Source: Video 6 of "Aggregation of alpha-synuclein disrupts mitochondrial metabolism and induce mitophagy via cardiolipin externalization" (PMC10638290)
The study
The authors use an optogenetic tool, LIPA (light-induced protein aggregation), to control clustering of alpha-synuclein, a protein linked to Parkinson's disease, with blue light, and ask how its expression and its clustering each relate to mitochondria. The LIPA-α-syn construct is α-synuclein fused to mCherry and the light-sensitive plant protein CRYolig2.

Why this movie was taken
It is the 0 h (unstimulated) condition of a live-imaging series in which other cells received 3, 6, 12 or 24 h of blue light. Live HEK cells stably expressing LIPA-α-syn also express mitoGFP. Red is the mCherry tag, showing where the LIPA-α-syn protein is; green is mitoGFP, marking mitochondria. Single panel, confocal microscope; the methods give one 2 µm stack about every 2 s for 5 min. The clock printed in the frames runs from 0.0 to 237.5 s over 96 frames (about 2.5 s per frame). Scale bar 10 µm.

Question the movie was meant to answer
Without prior blue-light stimulation, how are the LIPA-α-syn protein and the mitochondria distributed in the cell, how does each behave over a few minutes, and is there any visible interaction between them?

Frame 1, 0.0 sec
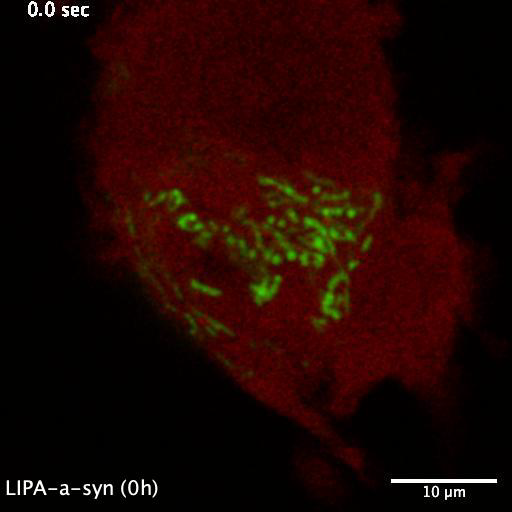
LIPA-α-syn is dispersed as unclustered protein through the cytoplasm of these HEK cells: the mCherry signal is an even haze, apart from faint spots barely brighter than their surroundings, one among the marginal mitochondria and one inside the main mitochondrial cluster. α-Synuclein is a small, largely disordered protein that exchanges between cytosol and membranes. Fused to CRYolig2, it should stay dispersed in the dark and oligomerise when blue light excites the cryptochrome's flavin. This unstimulated state therefore asks what expression alone does. The light that excites mitoGFP could itself activate CRYolig2, so the dark state is strictly guaranteed only at the start.

The mitochondria, marked by mitoGFP, gather in one part of the cytoplasm, with fainter, thin tubules following the cell margin. Many are dots about a micrometre or less across, short rods (an isolated one is about 3 µm long), or curled, ring-like forms, alongside a few longer tubules. Mitochondrial shape normally reflects fusion balanced against Drp1-driven fission, plus transport along microtubules. The many short forms could reflect α-synuclein overexpression, but tubules leaving the optical section would also look short. A dimmer oval beyond the cluster is a nucleus, so LIPA-α-syn is lower there than in the cytoplasm. Mitochondria stop where mCherry steps down on the near side of this nucleus, so it probably belongs to a neighbour without mitoGFP. A rounded lobe on the flank also lacks mitoGFP and may be another neighbour. LIPA-α-syn shows no enrichment on mitochondria; diffuse signal cannot exclude weak or transient membrane binding.

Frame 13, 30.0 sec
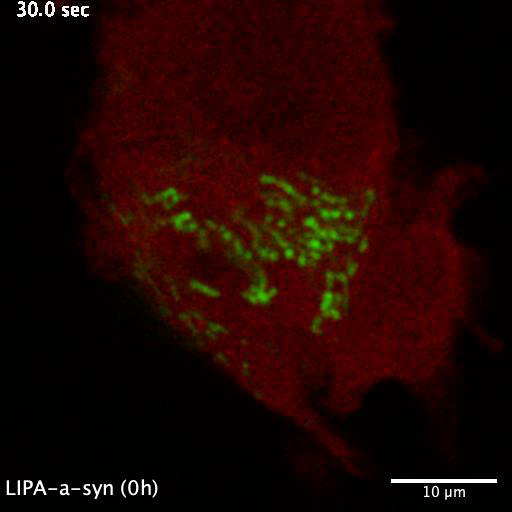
Over these 30 seconds the mitochondria mostly hold their positions and reshape locally. The isolated rod in the lower cytoplasm stays in place but shortens slightly, from about 3.3 to 3.0 µm, while the arched group next to the mitochondria-free lobe becomes squared and ladder-like within about 15 s, and a dim body below it comes to touch it. A thin tubule that ran from the main cluster to this group fades from view. Short pulls by microtubule motors, or actin and ER contacts, probably bend tubules this way. Touching ends and vanished links do not establish fusion or fission, because membranes can meet without joining and tubules can leave the optical section; the latter may also explain the patchier tubules along the margin.

LIPA-α-syn stays diffuse where mitochondria remodel, so this motion occurs without visible new clusters. The faint mCherry spot among the marginal mitochondria holds its place in a gap between them, at about a third above its surroundings, and the one in the main cluster also persists. The mCherry-filled cell edges extend and curl into thin folds, one opening as a hollow loop on the side away from the lobe, probably actin-driven ruffling, a sign that the cells remain active.

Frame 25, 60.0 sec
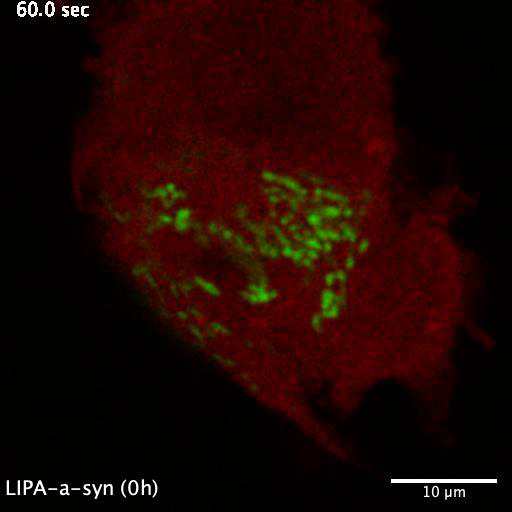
The mitochondrial network keeps its overall layout while individual organelles fold and compact locally, with no long-range transport visible. In the ladder-like group, the open upper part narrows into a small ring and the lower part becomes denser, while its thin outer side dims. Near the opposite margin, a ring-like mitochondrion closes into a compact body about a micrometre across. The isolated rod shortens further, from about 3.0 to 2.5 µm. These changes build over tens of seconds, as expected if tethered tubules bend under small motor or cytoskeletal forces. Rotation or a shift in depth could also close a ring or shorten a rod in projection, so this is not evidence of fission or swelling.

LIPA-α-syn remains overwhelmingly diffuse. An mCherry patch at the cell edge, at the border with the nucleus-bearing region, brightens from about 30 s, as a membrane fold would; weaker patches lie in the mitochondria-free lobe. The small spot among the marginal mitochondria persists, still in the gap between them, and none of these coincides with the remodelling. The cell edge stays active: the curled fold on the lobe partly withdraws and the long basal process begins to shorten.

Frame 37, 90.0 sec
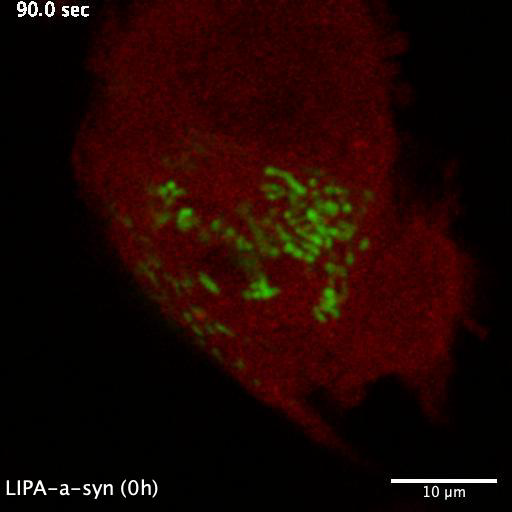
The mitochondria begin to creep together toward the nucleus, by about 0.3 µm in this half-minute, while the cell outline beside the nucleus and the marginal mitochondria do not follow. A shared shift of this kind probably reflects cytoplasm being carried as the cell contracts, rather than motors moving each organelle. Within the main cluster, irregular dots and short pieces resolve over about 15 s into a row of closely packed, near-parallel rods. The long tubule above them shares the creep and bows slightly. In the ladder-like group, the upper ring loses its bright corner and opens into a larger, fainter loop still bounded by the side arm, while the dense lower part opens into a fork. Small cytoskeletal pulls probably tilt and flex tethered tubules. The compact body near the opposite margin looks hollow again, which favours rotation or a depth shift over lasting compaction.

LIPA-α-syn remains diffuse, with no enrichment along these mitochondria. The edge patch near the nucleus shrinks to a faint streak, as a membrane fold might. The spot among the marginal mitochondria persists, and a mitochondrion now begins to overlap it; it could be a lysosome retaining acid-resistant mCherry, so contact alone does not show α-synuclein binding. Rounded protrusions, probably small blebs, appear along the edge beside the nucleus.

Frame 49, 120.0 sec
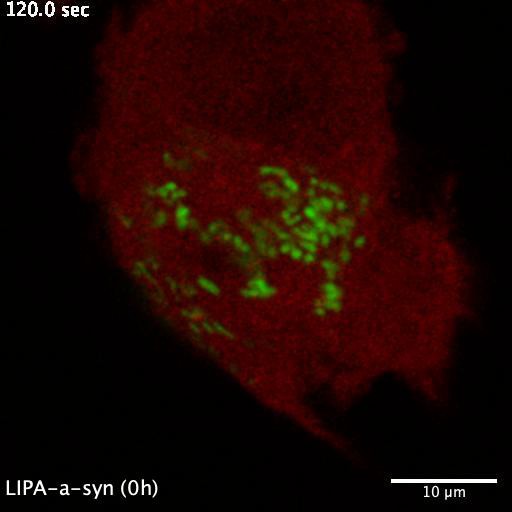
The mitochondria again deform in place without dispersing. In the ladder-like group, the loop under the upper dots narrows and closes between about 105 and 120 s as its side arm shortens out of view, and the upper and lower parts draw into one dense column that is also pulled toward the main cluster. The near-parallel rods begin to lose their alignment and look more beaded, and one small piece beside them curls into a C. The hollow body near the opposite margin becomes a short solid rod again, further favouring reversible tilting over a lasting shape change. A faint mitochondrion brightens near the nucleus-bearing region, probably by moving into the optical section; the arm may be lost the opposite way, so fission remains unproven.

LIPA-α-syn forms no obvious new clusters after two minutes. In other HEK cells LIPA-α-syn inclusions appear within seconds of stimulation (PMC8936469), so the imaging light has probably not activated CRYolig2 strongly here, although oligomers below resolution would be missed. The spot among the marginal mitochondria dims as a mitochondrion comes to lie across it; both barely move, so there is no co-movement to test attachment. The curled fold on the lobe has largely withdrawn, the membrane fold on the opposite edge rounds into a pale bulge, and the basal process has drawn back by more than a micrometre as the cytoplasm at its base thins.

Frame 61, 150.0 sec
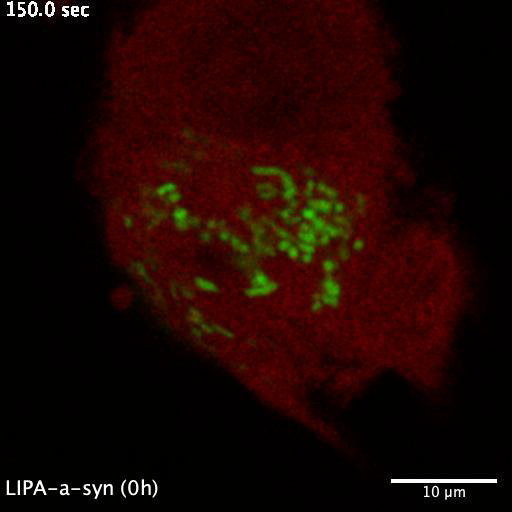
The cell puts out a round protrusion about 2 µm across beside the marginal mitochondria. It is absent at 130 s, visible by 135 s and brightest near 140 s. It is probably a bleb, where cytoplasmic pressure lifts membrane off the actin cortex; its apparent separation from the cell could mean the neck lies outside the section. It carries LIPA-α-syn but no visible mitoGFP, as expected if soluble protein flows in and mitochondria stay behind. Meanwhile a dark seam starts to show between the mitochondria-free lobe and the mitoGFP cell, so the lobe is probably a neighbouring cell whose contact is loosening.

The mitochondria keep their layout. The long tubule above the main cluster straightens along its outer arm and appears continuous around its bend, while the dim body beneath resolves into a ring. Bending or a small depth change could do this without fusion. The cluster becomes more beaded, and the ladder-like group stays compact, its upper end rounding into a dot.

LIPA-α-syn still forms no obvious new clusters. The spot among the marginal mitochondria is at its faintest, now lying under the end of a mitochondrion rather than beside it. That is overlap in projection, which could be contact or one passing above the other.

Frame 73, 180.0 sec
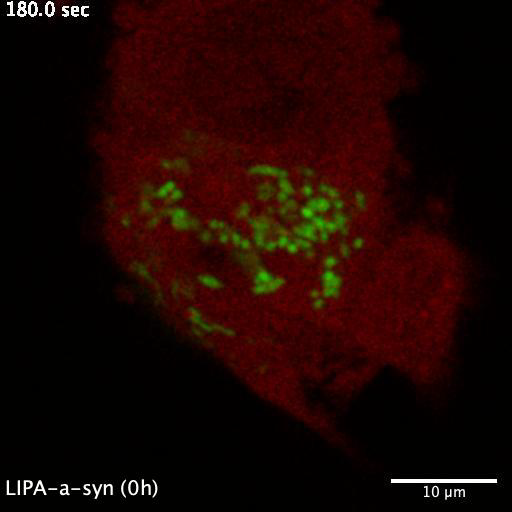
The long tubule above the main cluster loses its continuous bend. Its descending limb thins and becomes beaded from about 165 s, and by 175-180 s a dim gap or notch separates it from the outer arm. This is the best fission candidate so far, since Drp1 can constrict and cut a tubule within tens of seconds. The bend could also have tilted out of the section, and the pieces do not move apart. Nearby, the crowded mitochondria loosen into dots and a small ring-like arrangement. The fan-shaped mitochondrion below the cluster draws into a more compact wedge, and a dot beside the ladder-like group becomes more distinct. The shared creep toward the nucleus continues, about 0.2 µm for the population and 0.6 µm for the ladder-like group, with no individual long-range run.

LIPA-α-syn remains diffuse, with no build-up at the tubule's bend. The faint spot inside the main cluster sharpens from about 165 s as the mitochondria around it loosen. A few faint mCherry specks stand a little above noise in the mitochondria-free lobe, where they touch no labelled mitochondria.

The round protrusion fades to about half its brightness and shrinks, consistent with a bleb retracting as its actin cortex reforms, though it may be leaving focus. New bulges appear on the edge beside the nucleus, and the seam along the lobe deepens.

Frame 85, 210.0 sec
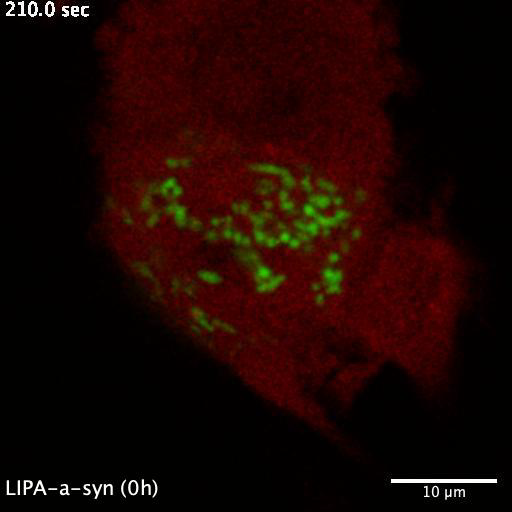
The gap flagged at 180 s as a fission candidate does not last. The outer arm of the long tubule runs around its bend without a visible break by about 185 s and still does at 210 s, so tilting or a depth shift now explains that gap better than a Drp1 cut. The lower limb instead ends as beads, which could be constrictions or parts leaving the section. The mitochondria creep a further 0.3-0.4 µm toward the nucleus while the nucleus itself does not shift that way. In the main cluster they open into a cup-shaped arc by about 195 s.

That arc curves around the small mCherry spot that has sat in this cluster, now clearer and about a third brighter than its surroundings. Mitochondria cupping a LIPA-α-syn-positive spot is the closest thing to an interaction so far, but the spot fills a gap rather than coinciding with mitoGFP, and the arc could have formed there by chance. The spot among the marginal mitochondria also brightens again at the end of a tubule, so its overlap persists, although neither moves enough to test attachment. LIPA-α-syn is otherwise diffuse.

The round protrusion is gone by about 195 s, thin projections replace the bulge above the lobe, and a new bulge forms on the edge beside the nucleus, consistent with continuing cortical actin turnover.

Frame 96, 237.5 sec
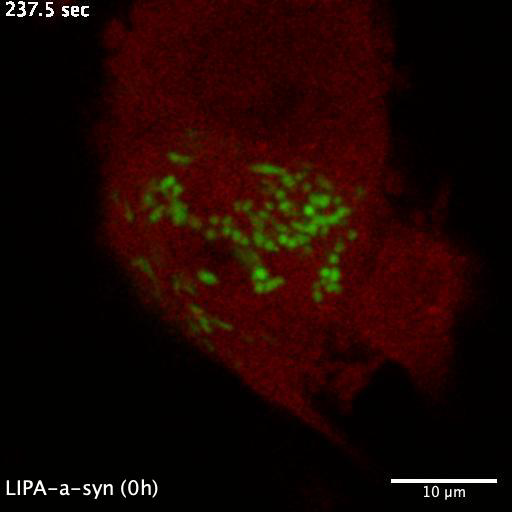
The mitochondria finish the recording still in one territory, flexing and beading without individual long-range travel, although the population has crept more than a micrometre toward the nucleus and the ladder-like group about 2 µm. That compact group resolves into distinct dots, and a string of beads becomes clearer between it and the main cluster. These could be separate small mitochondria or swellings on a tubule whose thin links are too dim to see. The cup-shaped arc does the opposite, straightening into an oblique bar several micrometres long. The long tubule's outer arm stays put while its bend becomes beaded again. This repeated loss and return of continuity fits tilting or reversible constriction better than completed fission. On the opposite side, two neighbouring dots come to look like one short rod, but fusion would need proof of matrix mixing.

LIPA-α-syn remains diffuse after nearly four minutes, with no obvious new clusters. The spot in the main cluster still sits against the straightened arc, and the marginal spot still overlaps the end of a mitochondrion. Both stay close to mitochondria without visible pulling, tethering or joint travel of their own. A small mCherry streak in the mitochondria-free lobe is probably a fold or vesicle and touches no labelled mitochondrion. Weak binding by the dispersed protein remains possible. Whether expression alone makes the mitochondria short would need a non-expressing control.

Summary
LIPA-α-syn is built to stay dispersed until blue light oligomerises CRYolig2, and in these unstimulated HEK cells it remains overwhelmingly diffuse from 0 to 237.5 s, lower in the nucleus than in the cytoplasm. Two faint mCherry spots are the exception, one among the marginal mitochondria and one inside the main cluster. The nucleus-bearing region and the flanking lobe lack mitoGFP and are probably neighbouring cells; a seam opens along the lobe after about 120 s.

The mitochondria keep to one cytoplasmic territory, with fainter tubules along the margin. They flex locally and, mainly after 60 s, creep together more than 1 µm toward the nucleus (about 2 µm for the ladder-like group), with no individual long-range transport. A tubule that seemed broken at 180 s looked continuous again by 185 s, so fission was not shown. Rods and tubules round up mainly in the first 100 s and thicken slowly throughout. The cells retract by roughly 9% in area while their edges ruffle. A probable bleb about 2 µm across appears by 135 s and is gone by about 195 s.

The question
Partly answered. Distribution is clear: LIPA-α-syn fills the cytoplasm without the large, bright clusters seen in this paper's cells stimulated for 3 or 24 h, as reported for unstimulated LIPA cells (PMC8936469), and mitochondria form a regional cluster of short rods, rings and dots. Behaviour is also clear: the protein stays dispersed and imaging light drives no obvious new clustering, while mitochondria rearrange locally, round up and drift together. Interaction is limited to the two faint spots. A mitochondrion comes to overlap the marginal one from about 90 s to the end, and an arc of mitochondria curves around the other from about 195 s. Neither shows pulling or joint travel that would establish attachment, and diffuse signal cannot exclude weak binding.

The paper's unstimulated LIPA-Empty cell has longer, networked mitochondria that keep their shape over the same time, yet its outline also shrinks by about a tenth. The short mitochondria are therefore compatible with an effect of α-synuclein expression, but one cell per condition cannot show it, and overexpression did not shorten mitochondria in HeLa, SH-SY5Y or PC12 cells (PMC3338674).

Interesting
1. Mitochondria become rounder during imaging. The isolated rod shortens from about 3.3 to 1.9 µm while its width grows from about 0.75 to 0.95 µm, most of the shortening coming before 100 s. Widening as it shortens favours real rounding over simple loss from the section. Phototoxic stress is one candidate, since laser exposure reversibly beads mitochondria in dye-stained fibroblasts (PMC11853634), but the LIPA-Empty cell did not round. Imaging-light activation of CRYolig2, tilting or slow defocus are others. The drift is fairly certain, its cause is not. Test with lower light doses, light-insensitive CRYolig2, a membrane-potential dye and Drp1 inhibition.

2. Two small mCherry spots sit beside mitochondria from the first frames, so imaging did not create them. They could be lysosomes holding acid-resistant mCherry or small α-synuclein assemblies. Their presence is fairly certain, their identity is not. Test with LysoTracker, phospho-S129 staining and an mCherry-only control.

3. A pocket of a few micrometres beside the main cluster holds about half the surrounding LIPA-α-syn and few mitochondria throughout, and shifts about 1 µm toward the nucleus with them. It may be a vacuole or dense organelle region, such as Golgi, that excludes the protein. The shared shift suggests the cytoplasm moves as a body, perhaps by cortical contraction. Test with Golgi, ER and endolysosomal markers in full z-stacks and with a myosin inhibitor.

